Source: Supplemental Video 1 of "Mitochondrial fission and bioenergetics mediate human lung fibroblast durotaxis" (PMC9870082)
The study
The authors grow primary human lung fibroblasts, isolated from donor lungs rejected for transplantation, on collagen-coated or collagen-containing polyacrylamide gels of soft, stiff or graded stiffness, and study their mitochondria, ATP production and movement.

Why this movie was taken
In the main assay, the position of a whole cell population on a gradient gel was compared at 2 hours and 7 days, and cell proliferation could affect that measurement. Individual cells were therefore followed by time-lapse microscopy for 24 hours on a gel whose stiffness changes gradually along one axis. No inhibitor or peptide treatment is mentioned for this movie. It is a single greyscale transmitted-light view with no fluorescent marker. The frame interval is not given. The white bar at lower right appears to be a scale bar, but its length is not given. The text available does not say which side of the frame is stiffer, or what the round ring-like features are.

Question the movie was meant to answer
How does a single lung fibroblast behave and move on a stiffness gradient over a day?

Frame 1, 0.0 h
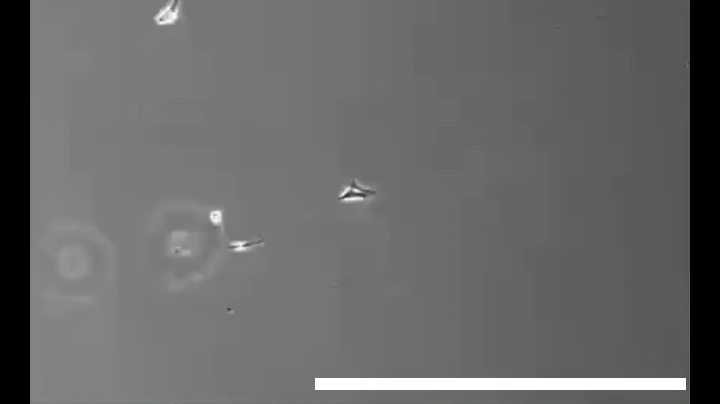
Primary human lung fibroblasts are pulling on a collagen-coated gel whose stiffness changes along one axis. In fibroblasts generally, integrins grip collagen, actin polymerisation pushes out protrusions, and myosin II pulls on the adhesions. Stiffer substrate resists that pull, so adhesions there tend to mature and carry more force. If one end of a cell gets better traction, the cell can drift toward it, which is durotaxis. This cycle costs ATP, hence the study's interest in mitochondria. A population can also shift if cells divide more on one side, so following individuals separates true migration from proliferation.

At the start, the cells are sparse and mostly attached. The central fibroblast has drawn out three corners around a compact body. Two fork away from the spindle-shaped neighbour; the third, on the neighbour's side, runs out into a fine thread that is soon lost in the heavily compressed background, so it may be a tail rather than a competing front. The neighbour is a narrow spindle with two opposed ends, already elongated along one axis, though a still frame cannot say which end leads. Beside the spindle sits a small, rounded, refractile body, possibly a poorly spread, dividing or dying cell. Another fibroblast lies at the field's edge. With so few neighbours, crowding should hardly steer the central cell. Neither its direction of travel nor the stiffer side can be read yet.

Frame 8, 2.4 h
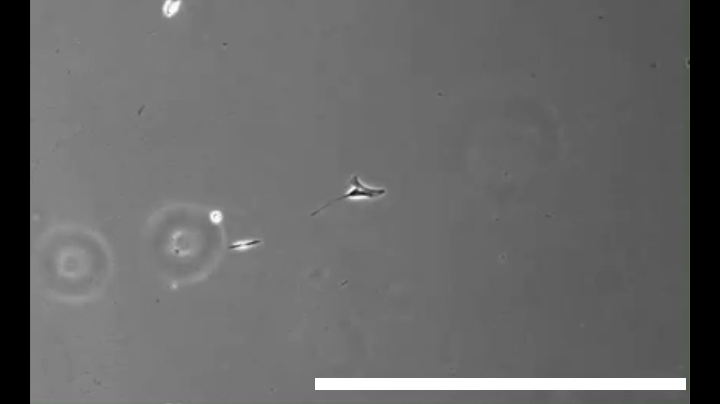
The central fibroblast is starting to travel along a front-rear axis: its broad, forked end advances away from the spindle-shaped neighbour, and the far tip of its long, thin tail follows a similar short distance, so the cell shifts rather than simply stretches. The rounded body stays put, which argues against field drift. Actin-driven protrusion probably pulls the front forward while myosin II tension and adhesion release free the tail. The tail, resolved in full by 2.1 h while the cell has not yet moved, was probably present from the start and hidden by compression rather than newly grown.

The spindle cell draws in its end nearest the central cell slightly, without net travel. The cell at the field's edge contracts from an angular shape into a compact, bright oval, suggesting weakened adhesion or a retracted tail. All these movements appear only between 2.1 and 2.4 h, after near-identical images that may be a held frame, so speed is uncertain. One short step cannot show durotaxis.

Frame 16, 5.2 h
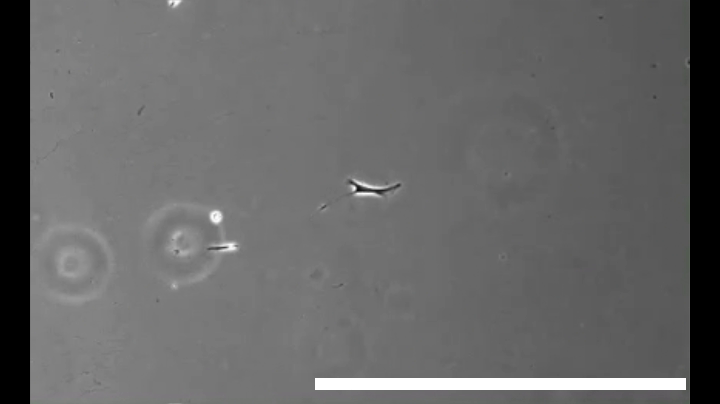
The central fibroblast now commits to one front. The arm pointing away from the spindle cell advances, while the other arm of the fork collapses back to become a rear corner, leaving a long, taut body. Its tail tip follows by about half as much, and the tail thins to a thread with a swelling near its end. Rear adhesions are probably releasing more slowly than the front advances, with myosin II tension stretching the cell between them.

The spindle cell also migrates, but the opposite way: a thin leading end extends and its bulky, bright rear follows with little change in length. Its earlier retraction now looks like the rear release that began this movement. The edge cell moves mostly out of view. Such divergent headings argue against a strong shared durotactic bias so far.

The rounded body has neither moved nor divided, making mitosis less likely. Movement appears in steps about 1.4 h apart, with held images between, so only average speeds are meaningful.

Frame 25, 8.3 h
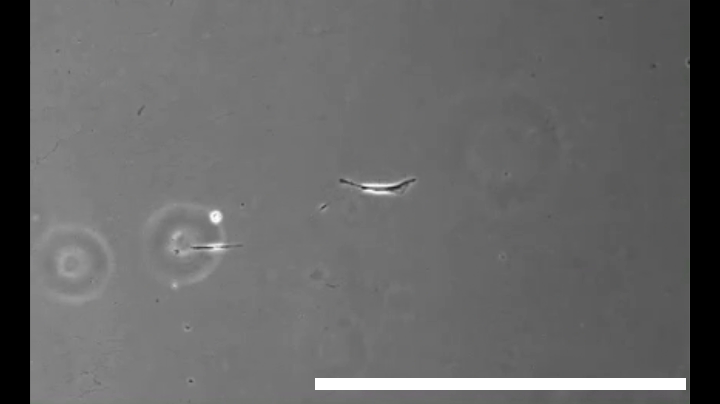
Both fibroblasts are lengthening into bipolar spindles, with protrusions now pulling against each other from opposite ends. The central cell's front keeps advancing and its body follows in each step, but its rear corner also grows backward into a new arm. The old tail thread fades to less than half its earlier contrast by 8.3 h, though a trace of it remains, while its swelling stays where it was. The thread is probably thinning as the cell pulls away, leaving an adherent remnant behind; migrating cells elsewhere leave membrane tethers, called retraction fibres, at the rear (PMC11473597).

The spindle cell's body moves away from the central cell by 6.6 h, with a faint process reaching out ahead of it. The body then stays nearly in place while that leading process becomes a continuous dark arm and the former rear also extends, making the cell much longer. Its polarity is therefore becoming two-ended, and its travel slows.

Both cells stretch along a similar axis, possibly guided by the substrate, but without a shared direction of travel. The rounded body remains unchanged, and the edge cell has left view.

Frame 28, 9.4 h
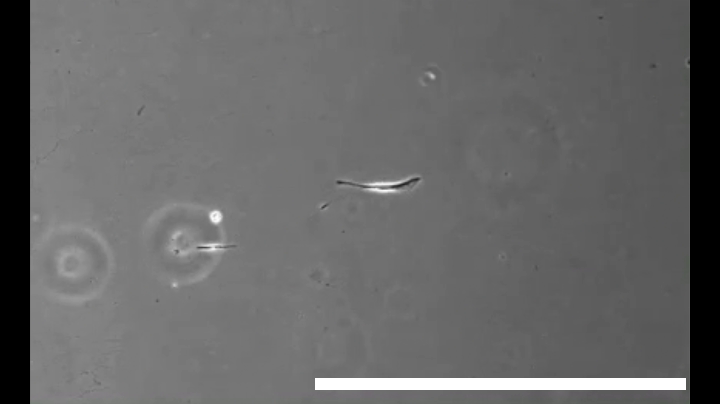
The two fibroblasts now diverge in how they balance protrusion and contraction. The central cell keeps lengthening at both ends, yet its thick body also moves forward by about as much as the leading edge and more than the rear arm creeps back. Its curved outline flattens slightly, as if tension were being concentrated along one axis between two gripping ends. The front is probably carrying more traction than the rear, so the body is hauled forward even though the rear has not let go.

The spindle cell does the reverse: both ends draw in and it shortens by about a quarter around a body that shifts only slightly, away from the central cell. Its earlier extensions were probably exploratory, with adhesions too weak to hold them against myosin II contraction.

The tail remnant stays anchored, and a faint trace still points from it toward the central cell. A small refractile body newly appears away from both cells, probably settled from the medium rather than a daughter cell. The two bodies still move in opposite directions, so no shared durotactic drift is apparent.

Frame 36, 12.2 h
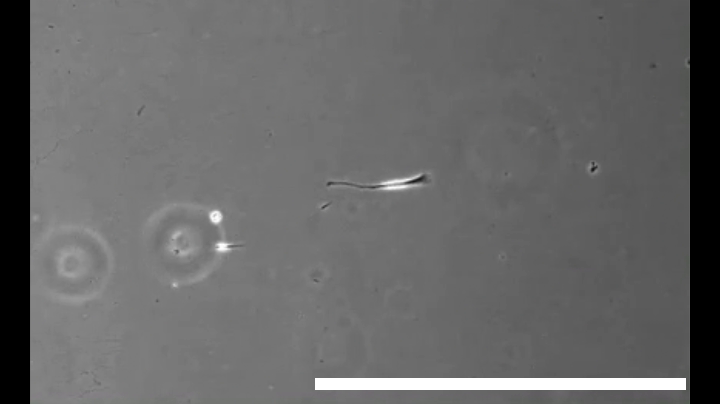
Both fibroblasts now shift their bodies the same way, the first time their headings have clearly agreed. The central cell's thick body slides toward the front in both steps, by 10.8 h and again by 12.2 h. The front advances in the first step and then broadens into a wedge, while the rear arm thins and creeps slightly farther back. Front adhesions probably carry enough load for myosin II to haul the body forward without waiting for the rear grip to fail.

The spindle cell reverses polarity between 10.8 and 12.2 h. Its end away from the central cell collapses into a compact, bright body, while the opposite end advances, shortening the cell by roughly a third. Rear adhesions probably released abruptly under contractile tension.

This agreement would fit durotaxis, but two cells over one step, with the stiffer side unknown, cannot establish it. The tail remnant stays anchored. The small refractile body has vanished, suggesting loose material rather than an attached cell.

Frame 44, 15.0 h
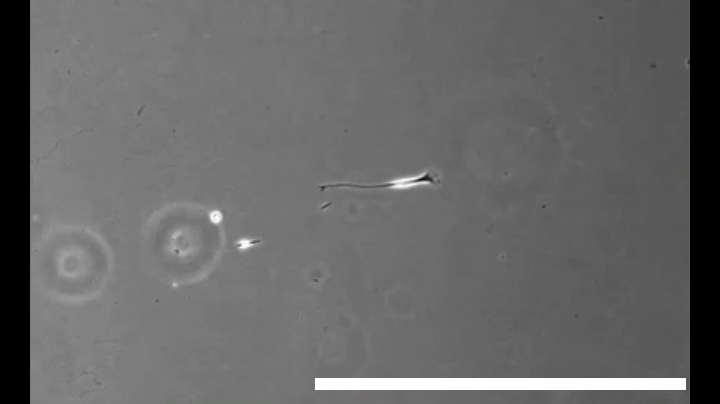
Both fibroblasts keep moving their bodies the same way, but by different mechanics. The spindle cell takes one large step by 13.6 h: its bright body moves most of a cell length toward the central cell while its leading tip gains less ground, so the arm between them shortens and thickens. The cell then almost stops. Myosin II contraction probably hauled the freed rear up to a front anchor, and the cell now needs new protrusion and grip. Its compact, bright shape shows that it remains poorly spread.

The central cell moves its body forward only gradually. Its front splays into a broader, toothed edge, probably by actin-driven protrusion, while the rear arm lengthens backward and ends in a small, hooked foot. The cell grows about a sixth longer, so the rear is still adhering rather than releasing.

A second step of agreement makes a shared cue somewhat more plausible, but two cells and an unknown gradient direction still cannot establish durotaxis. The tail remnant and rounded body stay fixed, ruling out field drift.

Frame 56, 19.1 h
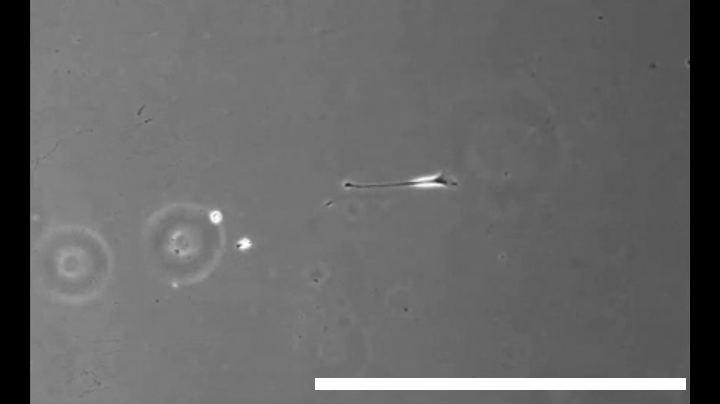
The central fibroblast goes from stretching to releasing its rear. Its front and thick body advance fairly steadily, while the rear foot holds until about 16.3 h and its wavy arm straightens. The foot begins to slip by 17.7 h, then makes its largest advance so far by 19.1 h, ending in a compact bulb. The cell ends slightly shorter. Myosin II tension probably built up along the arm until rear adhesions gave way. The body does not jump when they do, so the release mainly brings the rear up behind a body that was already moving.

The spindle cell makes no sustained progress. Short processes appear and withdraw on alternating sides, and by 19.1 h it is nearly round and bright. Its protrusions probably fail to form lasting adhesions; ill health or mitotic rounding cannot be excluded, but no division is visible.

The shared heading therefore lapses: the central cell persists alone, so one durotactic cue looks less convincing. The tail remnant fades and shifts slightly toward the central cell as the rear foot passes, so its own anchorage is loosening.

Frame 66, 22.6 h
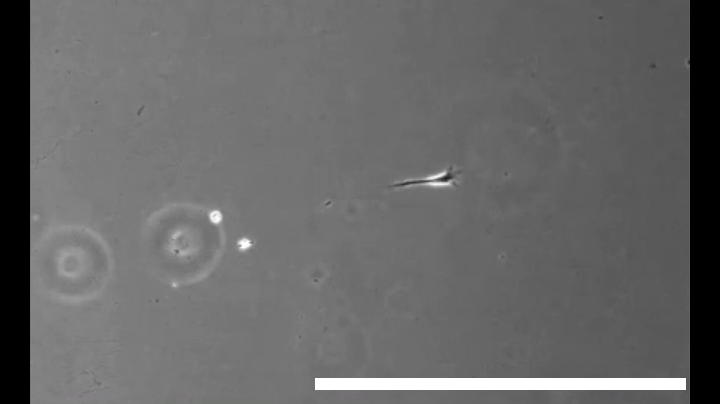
The central fibroblast is finishing the release phase of its stretch-and-release cycle. Its rear keeps sliding forward, fastest between 20.2 and 21.6 h, and the body follows only modestly while the leading edge barely gains ground. The cell therefore shortens by roughly a third, and the rear bulb gives way to a plain taper. Myosin II is probably reeling in a tail whose adhesions have let go, pulling against a front that still grips.

The front itself is remodelling: its single pointed tip becomes a curled, ruffle-like edge by 20.2 h, then several short spikes. Actin probably keeps pushing, but no protrusion yet wins and sets the next heading.

The spindle cell stays compact and bright, making only tiny processes. It has not divided, so mitotic rounding looks less likely and poor adhesion or ill health more so. With one cell persisting and the other stalled, the pair still cannot establish durotaxis.

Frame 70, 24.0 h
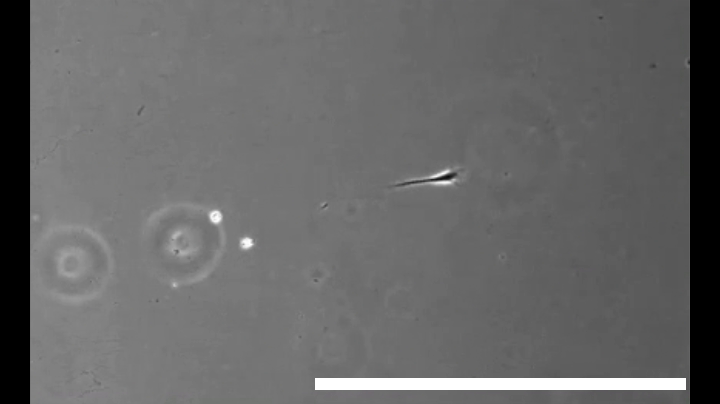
The central fibroblast is settling its front again while the rear retraction pauses. The upper and lower spikes at the leading edge shrink, leaving one main point along the cell's long axis. The body and tip edge forward by only a small fraction of a cell length, and the tapered rear hardly moves. One actin-driven protrusion has probably won, while the remaining rear adhesions may be gripping again. This could begin another stretching phase, but the movie ends too early to tell.

The spindle cell draws in its last small processes and rounds up with almost no travel; poor adhesion or ill health still seems likelier than mitosis. The tail remnant turns and slips slightly back, away from the central cell, so it is at most loosely anchored.

Over the day, the central cell's displacement is true migration: neither tracked cell visibly divides. Its persistence is compatible with durotaxis, but its neighbour's reversals and stall, and the unknown stiffer side, leave that unproven.

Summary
Fibroblasts migrate by pushing actin-driven protrusions forward, gripping collagen through adhesions, and pulling the body and rear along with myosin II. The movie shows the shape changes; these molecular roles are inferred. The central cell begins with a forked front and a long, thin tail, which compression hides at first (0–2.1 h), and commits to one front by 5.2 h. A swelling near the tail tip then stays behind while the thread to it fades (8.3 h). A new rear arm grows backward as the front and body go forward, so the cell stretches to a little over one and a half times its starting tail-to-front length, or about three times the starting length without the thread, by about 16–18 h. Its body moves forward in every step without a clear stall. The rear slips from about 17.7 h, mostly by 21.6 h, and between 19.1 and 22.6 h the cell shortens by roughly a third. By 24 h its body has moved a little more than one final cell length away from its neighbour.

The spindle cell moves the opposite way first (5.2 h), reverses between 10.8 and 12.2 h, stalls after 13.6 h and rounds up by 19.1 h. It ends almost where it started. Neither cell visibly divides.

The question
Partly answered. One fibroblast migrates persistently along one axis by front extension, steady body advance and late rear release, as the frames at 5.2, 12.2, 19.1 and 24.0 h show. Its displacement is not caused by proliferation, because it stays single throughout, and not by field drift, because the rounded body stays fixed. The movie therefore supports migration as one contributor to the population shift, but cannot exclude division over 7 days. It does not establish durotaxis: the stiffer side is unidentified, this movie has no uniform-gel comparison, and the only other trackable cell reverses and stalls. One stray cell would not refute durotaxis either: in mouse NIH3T3 fibroblasts on gradient polyacrylamide gels, the bias toward the stiffer side was read from many cells, most but not all following it (PMC8637444). Held images and an unknown scale bar also prevent reliable speeds.

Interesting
1. Body travel and rear release seem uncoupled. The central cell's body advances steadily while its rear holds, and does not speed up when the rear lets go, so front traction may set its pace while rear release mainly sets cell length. I am fairly confident of the sequence but not of the mechanism. Live paxillin imaging with traction force microscopy, with and without mild myosin II inhibition, would test it.

2. The two cells diverge: one elongates and persists, the other rounds up. Local stiffness, poor health or energy supply could explain this; my confidence is low. Map stiffness beneath each cell by atomic force microscopy, and combine ATP and mitochondrial-potential reporters with a viability dye across many cells.

3. The central cell leaves a tail remnant that persists to 24 h while fading and shifting slightly. It is probably shed membrane and adhesion material, possibly a track or signal for later cells; migrasomes form on retraction fibres left by migrating cells, at sites where integrins gather before TSPAN4 (PMC11473597). I am moderately sure it came from the tail, but its identity and function are speculation. A membrane dye with integrin and TSPAN4 labelling would identify it; following cells that meet it would test its effect.

